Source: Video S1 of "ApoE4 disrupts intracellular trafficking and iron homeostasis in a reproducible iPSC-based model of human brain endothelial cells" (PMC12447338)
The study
The authors differentiate human induced pluripotent stem cells into brain endothelial-like cells (iCE-BECs) and ask whether the ApoE4 gene variant, compared with ApoE3 in isogenic lines, affects intracellular transport in these cells.

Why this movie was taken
It is one of a pair of live-cell movies, one per genotype, used to follow transferrin inside cells. This one is most likely the homozygous ApoE3 line of isogenic pair 1 (Bioni037-A); no genotype label is visible in the first and last frames. Cells were incubated with fluorescent transferrin (Alexa Fluor 488, 25 µg/mL) for 3 h, then filmed for one minute on a widefield microscope at 100×. Green is the internalised transferrin; no other marker is shown. Single panel, 97 frames; the printed clock runs from 00:00 to 00:59 s, so frames are about 0.6 s apart. Scale bar 10 µm.

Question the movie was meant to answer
How do transferrin-labelled structures behave over one minute in these cells, and do sorting tubules form from them, and if so how often?

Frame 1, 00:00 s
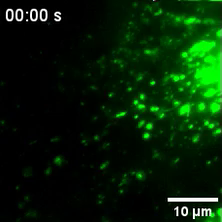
Brain endothelial cells import iron by binding transferrin to transferrin receptors, which clathrin-coated vesicles carry into early endosomes. Work in other cells shows that the acidic lumen strips off the iron while transferrin stays on its receptor. Narrow tubules then draw the receptor away from cargo bound for lysosomes, pinch off, and return it to the surface directly or through a recycling compartment near the nucleus. In brain endothelium, some of this traffic may also cross the cell. The movie asks how often endosomes send out such tubules; comparison with its partner asks whether ApoE4 changes this.

After 3 h of uptake, the pathway is probably near steady state, with transferrin in all its compartments at once. Dozens of separate endosomes occupy the cytoplasm, growing smaller and dimmer away from a dense cluster at one side, which is probably the perinuclear recycling compartment, although no marker confirms it and its saturated signal hides individual organelles. Some endosomes are round and others elongated, which could reflect tubulation, movement during exposure or unresolved neighbours. A faint thread about 4 µm long reaches from near a large endosome beside the cluster toward smaller ones. It is a candidate sorting tubule, but one frame cannot show whether it is growing, detaching or merely passing by.

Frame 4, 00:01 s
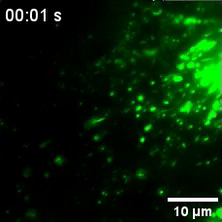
Endosomes here divide into a nearly stationary majority and a few that run in fast bursts, as expected if each one switches between tethered or slow phases and motor-driven transport. One elongated endosome holds still at first, then moves about 5 µm away from the dense cluster in just over a second, drawn out into a streak. Such a rapid outward run suggests kinesin on a microtubule, though polarity is unmarked and the streak may be motion blur rather than tubulation. Many others, including the large endosome beside the cluster, barely move.

The candidate tubule briefly becomes clearer as a curved thread, then fades to faint fragments in under two seconds. Scission would fit, but so would leaving the focal plane. Its inner end appears to curve past the large endosome, weakening the idea that it sprouted there. Nearby, two neighbouring endosomes now appear as one elongated body. They may be docking, fusing or simply overlapping, which widefield imaging cannot resolve.

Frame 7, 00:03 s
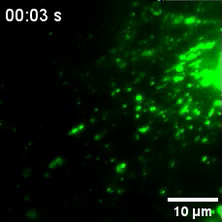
An endosome beside the dense cluster now gives the best evidence so far for a sorting tubule. Two round endosomes close together until they look like one body. From it a thin process points away from the cluster, first as a faint nub, then as a thread about 2-3 µm long that stays attached over successive frames. That fits membrane being pulled out by a motor, but no scission is visible, and a carrier passing underneath could look similar. A shorter free thread nearby has no clear parent.

The outward-running endosome covers roughly another 4 µm, then stops. It remains about 3.5 µm long and beaded at rest, so motion blur alone cannot explain its elongation; it is probably a tubular carrier or a chain of vesicles.

A second fast carrier appears abruptly in the outer cytoplasm at about 2.5 s, probably entering focus, and covers about 4 µm outward in just over a second. It looks two-lobed while moving, but no endosome lay in its path beforehand, so the leading lobe is more likely the carrier blurred by its own run than a docked neighbour. Elsewhere a faint endosome appears beside a round one before the two look like one elongated body; docking, fusion and overlap all remain possible.

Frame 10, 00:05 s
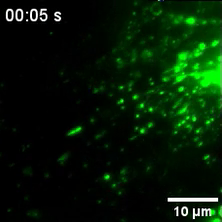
Endosomes that had just seemed to merge come apart here, so some of these contacts were probably brief docking or overlap rather than stable fusion. An elongated endosome resolves into two round ones about 2 µm apart, and the elongated chain beside the dense cluster also separates into rounder bodies. Fission could produce either change, but so could unresolved neighbours drifting apart.

The fast carrier in the outer cytoplasm runs about 3 µm farther, stops abruptly at 5 s and rounds up. Nothing is left behind in its track, so it was a single organelle whose extra lobe came from its movement. Its whole run covers nearly 8 µm at about 3 µm/s, far too fast and straight for diffusion.

The attached thread near the cluster persists without clear growth or scission, so not every candidate tubule is released within seconds. The shorter free thread moves outward by 2-3 µm, roughly along its own axis, as a tubular carrier pulled by a motor would. A dim peripheral endosome moves about 1.5 µm inward, suggesting traffic in both directions, possibly through dynein as well as kinesin. The first outward-running carrier remains nearly stationary.

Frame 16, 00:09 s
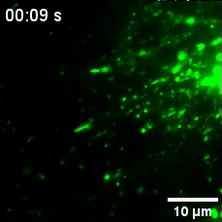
Transferrin carriers now show that a single organelle can reverse direction. The elongated carrier that had run outward and paused goes about 2 µm farther, stops near 7-8 s, then returns roughly 3.5 µm inward by 9 s. It is drawn out and tapered during the return. Opposing kinesin and dynein on one carrier would explain this, so its outward run was not a one-way delivery to the surface.

An elongated carrier in the crowded cytoplasm may be a tubule released inward. It first lies just beyond a round endosome, a thin link joins the two at about 8.7 s over roughly 5 µm, and by 9.3 s the link is gone while the carrier lies beside another elongated endosome farther in. Scission would fit, but a link seen in one frame could be blur of a passing carrier. Another carrier appears abruptly in the periphery, probably entering focus, then moves inward as a two-lobed body about 4 µm long, either stretching or two carriers in line.

Next to the cluster, a compact endosome extends outward into a thread about 3.5 µm long within 2-3 s, a good tubulation candidate. The earlier attached thread is no longer distinct by 9 s, but no detached fragment establishes scission over retraction or loss of focus.

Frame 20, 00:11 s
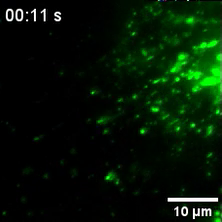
Inward transport dominates the visible runs here. The two-lobed peripheral carrier becomes a single rod and travels about 7 µm toward the cell interior in under 2 s, nearly 4 µm/s, far too directed for diffusion and at the fast end of dynein-driven speeds reported in other cells. It thins and dims before its trace becomes uncertain, probably by leaving focus, though membrane loss or fusion cannot be excluded. The elongated carrier that had reversed continues about 4 µm farther inward, more slowly, then shortens and fades. Its return is therefore sustained.

In the mid-cytoplasm, two endosomes about 5 µm apart approach from opposite sides and end as one compact body. This coordinated convergence supports docking or fusion better than the earlier brief contacts, but overlap remains possible. Beside the cluster, a compact endosome moves inward and lines up with an elongated neighbour, trailing a thin outward nub: another tubule candidate. No clear scission is seen.

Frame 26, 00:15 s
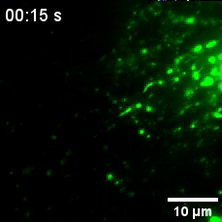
A mid-cytoplasm endosome now gives the strongest sorting-tubule sequence so far. A short process attached to a round body lengthens outward over about 3 s, until the pair spans roughly 3.5 µm; the process then bends and, in the last 0.6 s, its tip advances another micrometre while a dim gap opens behind it. The round body stays close to its place. A motor pulling on receptor-rich membrane followed by scission would explain this, but the link could still exist below detection, and two touching carriers could separate the same way. Only continued independent movement would settle it.

Farther out, a rod now points at a round endosome and resembles another tubule. However, it is probably the dimmed carrier that reversed earlier, because a rod can be followed from that carrier's last position about 4-5 µm inward along the same line. It pauses near 14 s and then touches the endosome, so arrival or docking fits better than budding. Its inward journey since turning would then total about 12 µm. A compact peripheral endosome also runs roughly 5 µm inward in about 2 s before becoming hard to follow. Inward transport therefore continues while the candidate tubule extends outward.

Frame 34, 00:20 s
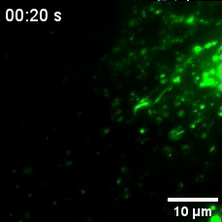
Sorting endosomes here appear to form tubules, release one and direct them outward. The process that had parted from its round parent in the mid-cytoplasm straightens and continues about 2-3 µm outward over some 2 s while the parent stays nearly still. That independent movement makes scission much more likely, though touching carriers remain possible. It reaches an elongated endosome and is no longer distinct, so docking or fusion is plausible.

A neighbouring compact endosome then extends an attached thread from about 4 to 8 µm in roughly 2.5 s, a rate kinesin could supply. By 20 s the thread is shorter and a dim gap lies near its parent; scission, partial retraction or focus loss could explain this. Meanwhile the first parent sends a fainter parallel thread toward the same elongated endosome, suggesting that one endosome can tubulate repeatedly along shared tracks.

That elongated endosome formed when the earlier rod joined a round body; their lasting union favours docking or fusion. A peripheral endosome also moves about 6 µm outward, so inward transport no longer dominates.

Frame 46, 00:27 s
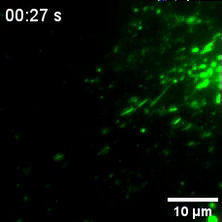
Transferrin tubules here can shorten and extend again from the same site, so a gap beside the parent at 20 s was not reliable evidence of scission. The long thread first breaks into shorter pieces, lengthens, becomes patchy again, and then grows from roughly 3 to over 6 µm between 25 and 27 s. It again reaches close to a round body at the parent's position, now smaller and dimmer. Repeated motor pulling countered by membrane tension could explain this; successive tubules or focus changes could look similar.

A bright rod nearby makes the clearest reversal so far. It runs about 5 µm outward in 2.5 s, turns at 23 s within a single frame interval, and goes about 7 µm inward by 27 s, at roughly 2 µm/s both ways. Such a quick switch at equal speed suggests that opposing motors sit on the same carrier and exchange control.

The elongated endosome farther out dims and gives way to two parallel rods by 24 s, which later lie end to end, the leading one about 2-3 µm farther outward. This favours docked carriers separating over lasting fusion, though fission is possible. The dense cluster also resolves into separate elongated bodies, through dispersal or a focal shift.

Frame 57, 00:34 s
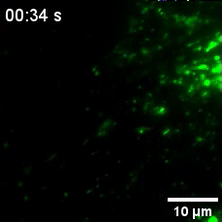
Tubules here are short-lived, and one seems to withdraw without being released. In the outer cytoplasm, an elongated endosome pushes a thin process outward to almost 5 µm between 31 and 32 s, nearly reaching a dim neighbour. The process then shortens by more than a micrometre over the next 2 s while staying attached, and no detached piece leaves. Membrane tension pulling a tubule back after a motor lets go would explain this, although the body also shifts toward the process.

The long thread that regrew by 27 s is gone by 29 s, while the round body at its inner end stays; fast departure after scission, retraction or loss of focus could each explain this. At 31-32 s a short rod moves almost 2 µm outward along the former track, possibly a released carrier, although nothing links it to the thread. Beside the dense cluster, a dim endosome sends out another candidate tubule, which reaches about 4-5 µm by 31 s and is indistinct a second later, leaving a round body.

In the mid-cytoplasm, an elongated carrier moves outward and broadens, perhaps joining another, then shifts inward, stretches and compacts again by 34 s. That is the back-and-forth expected of opposing motors, and shows that elongation alone does not mean budding.

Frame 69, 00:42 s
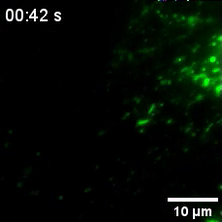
Sorting endosomes can probably also send tubules inward, toward the dense cluster. A nearly stationary round endosome extends a thread from a short stub at 34 s to a tip about 4 µm away by 37 s, with a dim gap beside the parent. By 38 s the thread is gone and a two-stranded carrier lies farther inward; it bends, moves inward again and fades by 42 s. Scission followed by dynein-driven transport would explain this, but a passing carrier could too.

The mid-cytoplasm carrier that had stretched and compacted by 34 s probably runs about 4-5 µm outward by 38 s, stopping near that parent. At 40 s a brighter body about 4 µm long suddenly occupies the spot, then appears shorter by 42 s with a separate rod nearby. Arrival and fusion followed by fission would fit, as would focus changes or two carriers separating. The rod that made the U-turn at 23 s sets off outward once more, covering about 3 µm at 36-37 s before it dims, so its inward leg was not final either.

Farther out, a broad, dim structure resolves into parallel strands, then a thin thread, leaving a small remnant. It was probably several clustered carriers or tubules dispersing, rather than one large endosome.

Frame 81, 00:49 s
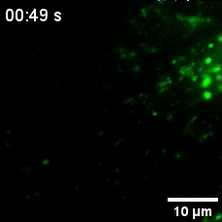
Transferrin sorting here combines a probable scission event with possible endosome fusion. A thin process appears against a large endosome beside the dense cluster at 43 s, lies next to it with a narrow gap by 44-45 s, then travels outward as a separate rod, about 6-7 µm in 6 s. That sustained independent movement fits a tubule released to a kinesin, although a carrier emerging from behind the bright endosome would look the same.

Meanwhile the large endosome itself shifts almost 3 µm outward and meets a dimmer neighbour. By 47 s they look like one round body, which lasts to 49 s, favouring fusion or close docking over a brief pass.

In the mid-cytoplasm, the bright body that appeared at 40 s narrows into an outward-shifted rod and is lost by 44 s, weakening the case for stable fusion there. A rod nearby probably runs about 6 µm inward between 44 and 48 s to join a cluster of small endosomes, so opposite traffic continues alongside the outward release.

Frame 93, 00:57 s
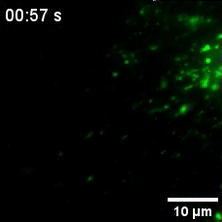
Large endosomes themselves are being transported here, and they still produce candidate tubules. The round endosome that may have formed by fusion leaves the side of the dense cluster, travels about 4-5 µm outward by 53 s and pauses for around 2 s. It remains one body throughout, which strengthens fusion over brief docking. By 57 s it has moved about 1 µm farther with a thin process pointing outward, which may be a new tubule or the endosome being stretched by a motor.

At the cluster's edge, a bright endosome broadens outward at 52 s, extends a short process by 54-55 s, and by 57 s a separate rod about 2 µm long lies beyond it. Scission fits, but one frame of separation cannot exclude a passing carrier. Another endosome gains an inward thread, then a gap, yet grows brighter, so cargo arrival or refocusing is as plausible as budding.

A peripheral endosome creeps inward at about 0.4 µm/s, far slower than the earlier runs, probably through intermittent motor pulling.

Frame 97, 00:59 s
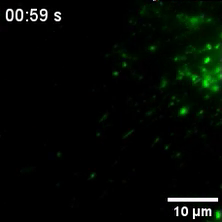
Sorting endosomes are still tubulating as the minute ends. At the upper edge of the dense cluster, an elongated endosome extends an attached thread outward, reaching about 3 µm by 58 s. It is the same endosome that had an inward thread a few seconds earlier, so one body may tubulate in both directions. Its signal falls by about a third as the thread grows, as expected if receptor-rich membrane flows into a tubule. The thread then dims without lengthening further by 59 s, and the body goes on losing signal, so loss of focus or an unseen departure must contribute; retraction, breakup and defocus cannot be told apart.

The separate rod at the cluster's edge moves about 1 µm outward, then roughly 3 µm back inward toward the crowded organelles. That independent movement favours a free carrier, though possibly not one born there, and release need not commit a carrier to outward delivery. The large endosome loses its process and rounds up without a clear detached piece, so retraction of a stretched protrusion fits better than scission.

In the periphery, one elongated carrier runs about 4-5 µm inward at nearly 2 µm/s, while the slowly creeping endosome halts and slips about 0.6 µm back. Tubulation recurs throughout the minute, but an exact scission rate cannot be assigned.

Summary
Brain endothelial-like cells carry internalised transferrin, presumably still receptor-bound, in sorting endosomes. From other work, these separate receptors into tubules for recycling (PMC5179261). At 0 s endosomes fill the cytoplasm around a dense, probably perinuclear cluster. Most barely move, while a minority run several micrometres, presumably on microtubules. One elongated carrier runs outward at 1-3 s, reverses at 8-9 s, and probably travels about 12 µm inward to meet a round endosome at 15 s. Inward runs prevail at 9-15 s, reaching about 4 µm/s, before two-way traffic resumes; another carrier makes a sharp U-turn at 23 s. A mid-cytoplasm endosome extends a process at 12-15 s, which separates and travels outward by 20 s. A neighbour's thread reaches about 8 µm, shortens, regrows at 25-27 s and is gone by 29 s. A peripheral endosome extends and shortens a process at 31-34 s. Another probable tubule leaves a large endosome at 43-49 s; that endosome joins a neighbour by 47 s, and the combined body moves outward by 53 s. Candidate tubules still form at 54-59 s. Signal falls to about a fifth over the minute and fewer endosomes stay visible. The companion movie dims almost as much and threads remain sharp late on, so bleaching is the likeliest cause.

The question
The movie answers partly. Transferrin endosomes switch between near-rest and fast runs both ways, and they meet, separate and sometimes stay joined. Tubules very probably form: about fifteen candidates appear, most lasting seconds. The best evidence for release is at 12-20 s and 43-49 s, when a process parts from its parent and moves independently; two inward candidates, at 8-9 s and 34-42 s, are weaker. Not every tubule is released: the 18-27 s thread closes its gap again, and the 31-34 s process shortens while attached. These counts, in part of one cell, are not a reliable frequency: widefield overlap, 0.6 s sampling and dimming both hide and mimic events. The companion movie shows mostly round endosomes and fewer elongated ones, but it covers a different cell region and carries no genotype label, so the genotype effect cannot be judged here.

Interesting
1. One site appears to extend tubules repeatedly along shared tracks (18-27 s), and another process seems to retract (31-34 s). This could mean a stable sorting domain beside a microtubule, with motor pull opposed by membrane tension. Moderately sure of repeated extension, unsure of the mechanism. Test: image a retromer or sorting-nexin marker with labelled microtubules, and inhibit kinesin or dynein.

2. Elongated carriers reverse, most clearly a rod that runs 5 µm outward and then 7 µm inward at about 2 µm/s each way (20-27 s); one probably released near the cluster's edge also turns back inward (57-59 s). Release may therefore not commit transferrin to the surface. Sure of reversal, less sure of the second carrier's origin. Test: photoactivate transferrin receptor on one endosome and follow its carriers, using TIRF to detect surface delivery.

3. Two endosomes become one body that stays together for over 10 s while moving several micrometres (47-59 s). Fusion would suggest that sorting endosomes exchange contents while losing tubules, restoring size. Moderately sure they joined, not that their lumens merged. Test: load two transferrin colours sequentially and look for mixing by fast 3D imaging, with and without Rab5 or EEA1 disruption.

